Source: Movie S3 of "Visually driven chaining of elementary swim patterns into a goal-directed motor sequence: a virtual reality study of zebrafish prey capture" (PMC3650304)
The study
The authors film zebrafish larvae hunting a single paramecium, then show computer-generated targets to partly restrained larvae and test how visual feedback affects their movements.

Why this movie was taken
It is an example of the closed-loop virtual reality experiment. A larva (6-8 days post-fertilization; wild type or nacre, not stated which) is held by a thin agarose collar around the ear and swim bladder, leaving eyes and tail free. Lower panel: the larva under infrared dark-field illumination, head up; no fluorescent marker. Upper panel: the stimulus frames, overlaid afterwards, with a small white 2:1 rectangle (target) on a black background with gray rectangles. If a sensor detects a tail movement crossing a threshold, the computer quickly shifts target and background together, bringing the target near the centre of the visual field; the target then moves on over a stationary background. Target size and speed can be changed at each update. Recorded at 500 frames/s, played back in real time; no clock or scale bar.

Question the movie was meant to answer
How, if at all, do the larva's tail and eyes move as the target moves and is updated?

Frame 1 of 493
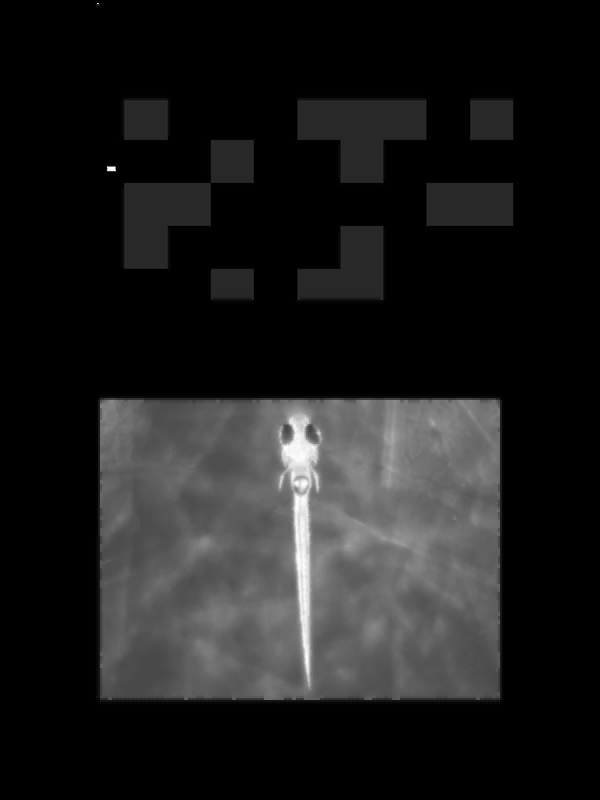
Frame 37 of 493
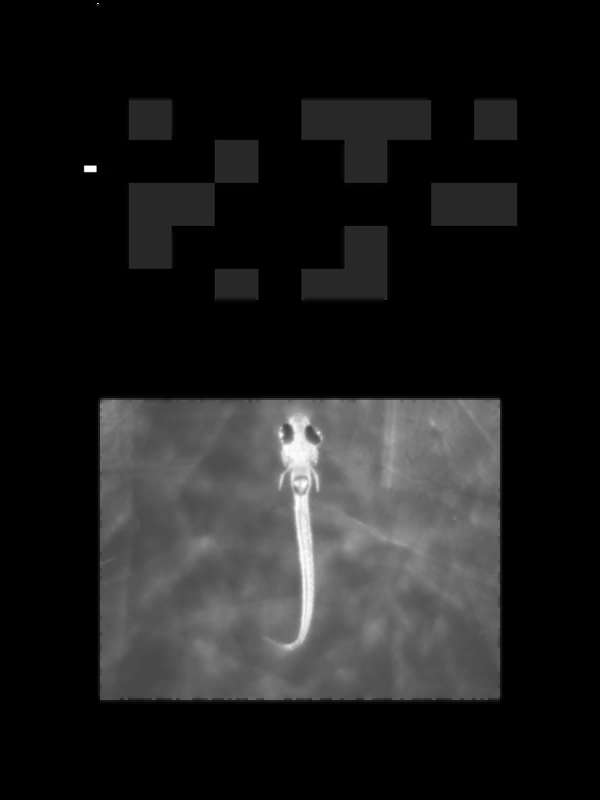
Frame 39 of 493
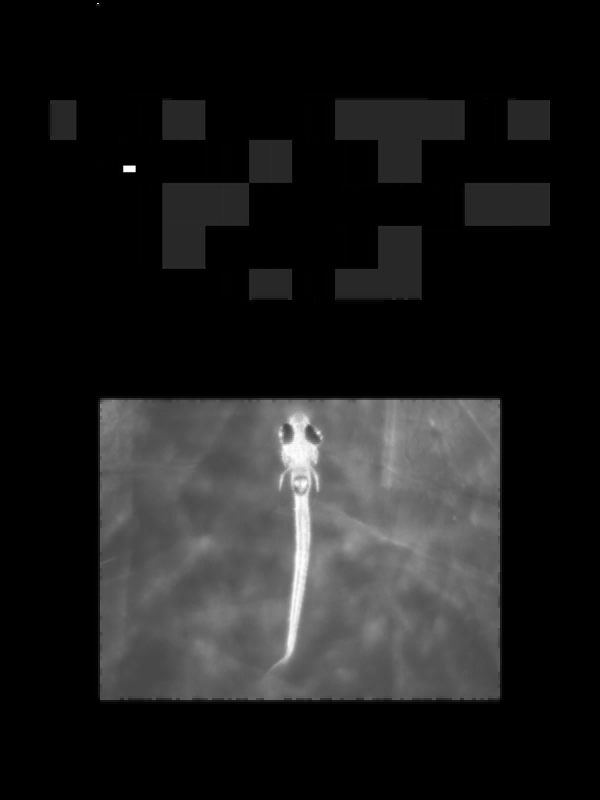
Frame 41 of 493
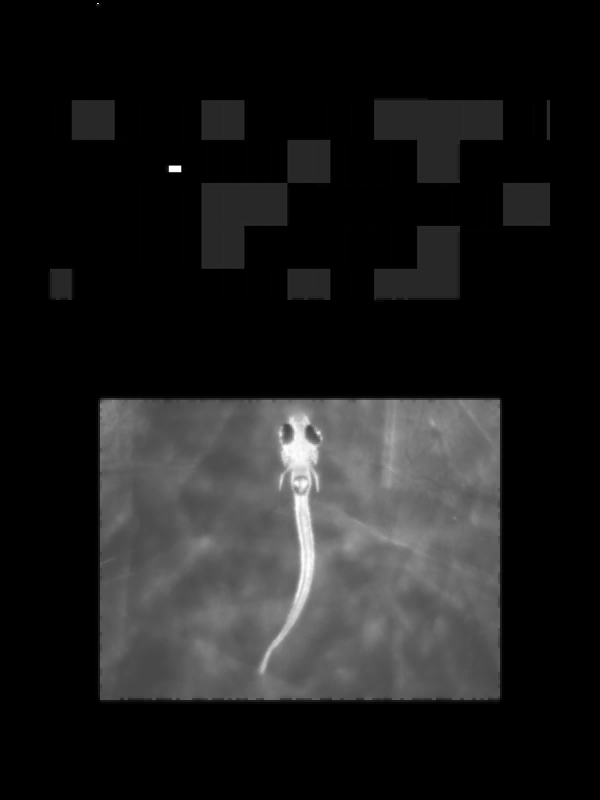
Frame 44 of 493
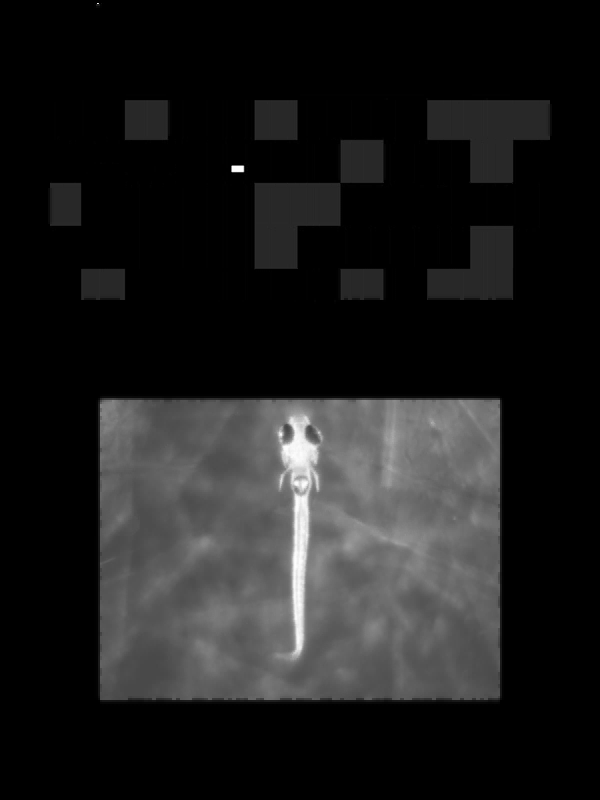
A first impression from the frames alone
The larva converges in two steps, with the eye opposite the target doing most of the converging each time. Seen, using the angles in my notes: at the first bout the eye opposite the target rotates nasally and keeps that angle, while the target-side eye returns to near its resting angle. At the second bout the target is on the other side. The other eye now makes the large nasal swing, while the first ends about as nasal as before. Strong convergence is therefore reached one eye per bout, about 1 s apart. Established: hunting is usually said to begin with both eyes rotating nasally together. Inference: each tectal or hindbrain side may recruit the medial rectus of one eye, with a holding signal that outlasts the bout, so convergence could be summed from two lateralized commands. The alternative is an ordinary gaze shift at bout 1 followed by a separate full convergent saccade at bout 2.

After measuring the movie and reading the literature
Larva crosses its eyes in two steps
A young zebrafish hunting a virtual target turned mainly one eye inward on its first swim and the other eye on its second, about one second later, which the authors themselves already describe and plot.

The observation is real, but it is one larva and two bouts, the source paper already reports it, and its proposed cause is untested. The deciding test, a second target on the same side as the first, is in none of the movies opened.

The left eye begins near 0 deg and the right eye near 19 deg nasal. At the first bout, with the target on the left, the right eye swings inward to 34 deg and holds 26-29 deg for about a second. The left eye swings outward by about 11 deg and returns. At the second bout, with the target right of centre, the left eye swings inward by about 30 deg and stays, while the right eye dips outward by about 14 deg and returns to within 3 deg of its earlier position. Vergence goes from 18 to 29, sags to 27.5, then rises to 55 deg and stays near or above 50. Rest noise is about 1 deg, the head moves at most 0.05 px, and the pattern survives three thresholds. The rule therefore holds in 2 of 2 early bouts; in the three later bouts, with both eyes already converged, it holds in 0 of 3. Movie S4 is the same recording, and S2 is too coarse to test.

The source paper names a 'two-step eye convergence pattern', uses it to define the start of a hunt, and reports it for the closed-loop sequences illustrated by these movies. Figure 5D shows eye traces that match this movie, including the brief outward dips; Figures 1D and 5E give group means. The authors also infer that the two eyes can be controlled independently. Figures 6 and 7 show tail and target timing only.

Each early bout begins with both eyes rotating the same way, then the target-side eye reverses. PMC7618497 describes such biphasic convergent saccades and proposes one-eye commands. The match is imperfect: the outward swings here are larger, the bout 1 return slower, and vergence after bout 1 modest. An ordinary gaze shift at bout 1 therefore remains possible.

Whether the second eye converges because the target changed side cannot be told. The restrained undershoot and overshoot designs have the second target across the midline, so side and bout order are confounded. In free hunting the first ipsilateral eye catches up although most turns undershoot, which weighs against a strict side-change rule; that is inference. Nothing established here is new, and the score is low.

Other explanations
1. Ordinary gaze shift at bout 1, then a full convergent saccade at bout 2: about 30%. For: bout 1 starts as a same-direction rotation and adds 11 deg vergence against 27 deg at bout 2. Against: the raised vergence lasts the whole 1 s rest, and in 19 restrained sequences the contralateral eye is already at its maximum, about 34 deg, after swim 1.
2. Strict lateralized summing, where the second eye converges only because the target changes side: about 10%. For: the side does change in this one case. Against: 0 of 3 later bouts with the target on the right add left-eye convergence, though a ceiling may explain that; undershoot and overshoot designs both have the second target across the midline, so side and bout order are confounded; in free hunting the first ipsilateral eye catches up although most turns undershoot (inference).
3. Head movement or measurement artefact: under 2%. Against: head shift at most 0.05 px, stable across thresholds, visible by eye, matches the authors' own traces.
Rivals 1 and 2 are not mutually exclusive with one-eye commands, so these figures do not sum to one.

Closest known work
PMC3650304 (opened, source) is the nearest: same phenomenon, very probably the same trace, same independent-control idea. Not stated in the passages read: the rule in terms of the current target's side, or tectal sides. Nothing established is left as new.
PMC7618497 (opened, passages): biphasic convergent saccades, an initial conjugate rotation then reversal of the abducting eye after about 26 ms, for eccentric prey; one-eye commands proposed. It describes single events, with smaller temporal swings.
PMC7618498 (opened, passages): medial rectus motoneuron subsets for convergent saccades, largely monocular nIII commands, presumed tonic holding signal; no two-bout test in the passages read.
PMC6783268 (opened, passages): unilateral pretectal stimulation gives convergent saccades with tail movement tending to the opposite side; about the side of the command, not one eye per bout.
PMC8209155 and PMC5050213 (not opened; search entries only): monocular or independent eye control.

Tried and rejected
The first two crops missed the eyes. A simple threshold of 75 or 85 lost one or both eyes in many frames, so intensity-weighted axes were used. Whole-panel target tracking mixed in fish pixels and was dropped for small-window positions; that window returned no pixels at the first target position, so 'left' at bout 1 is read from the frame sheets. Eye angles in S2 could not be measured. The rule was tried on bouts 3-5 and failed there, 0 of 3.

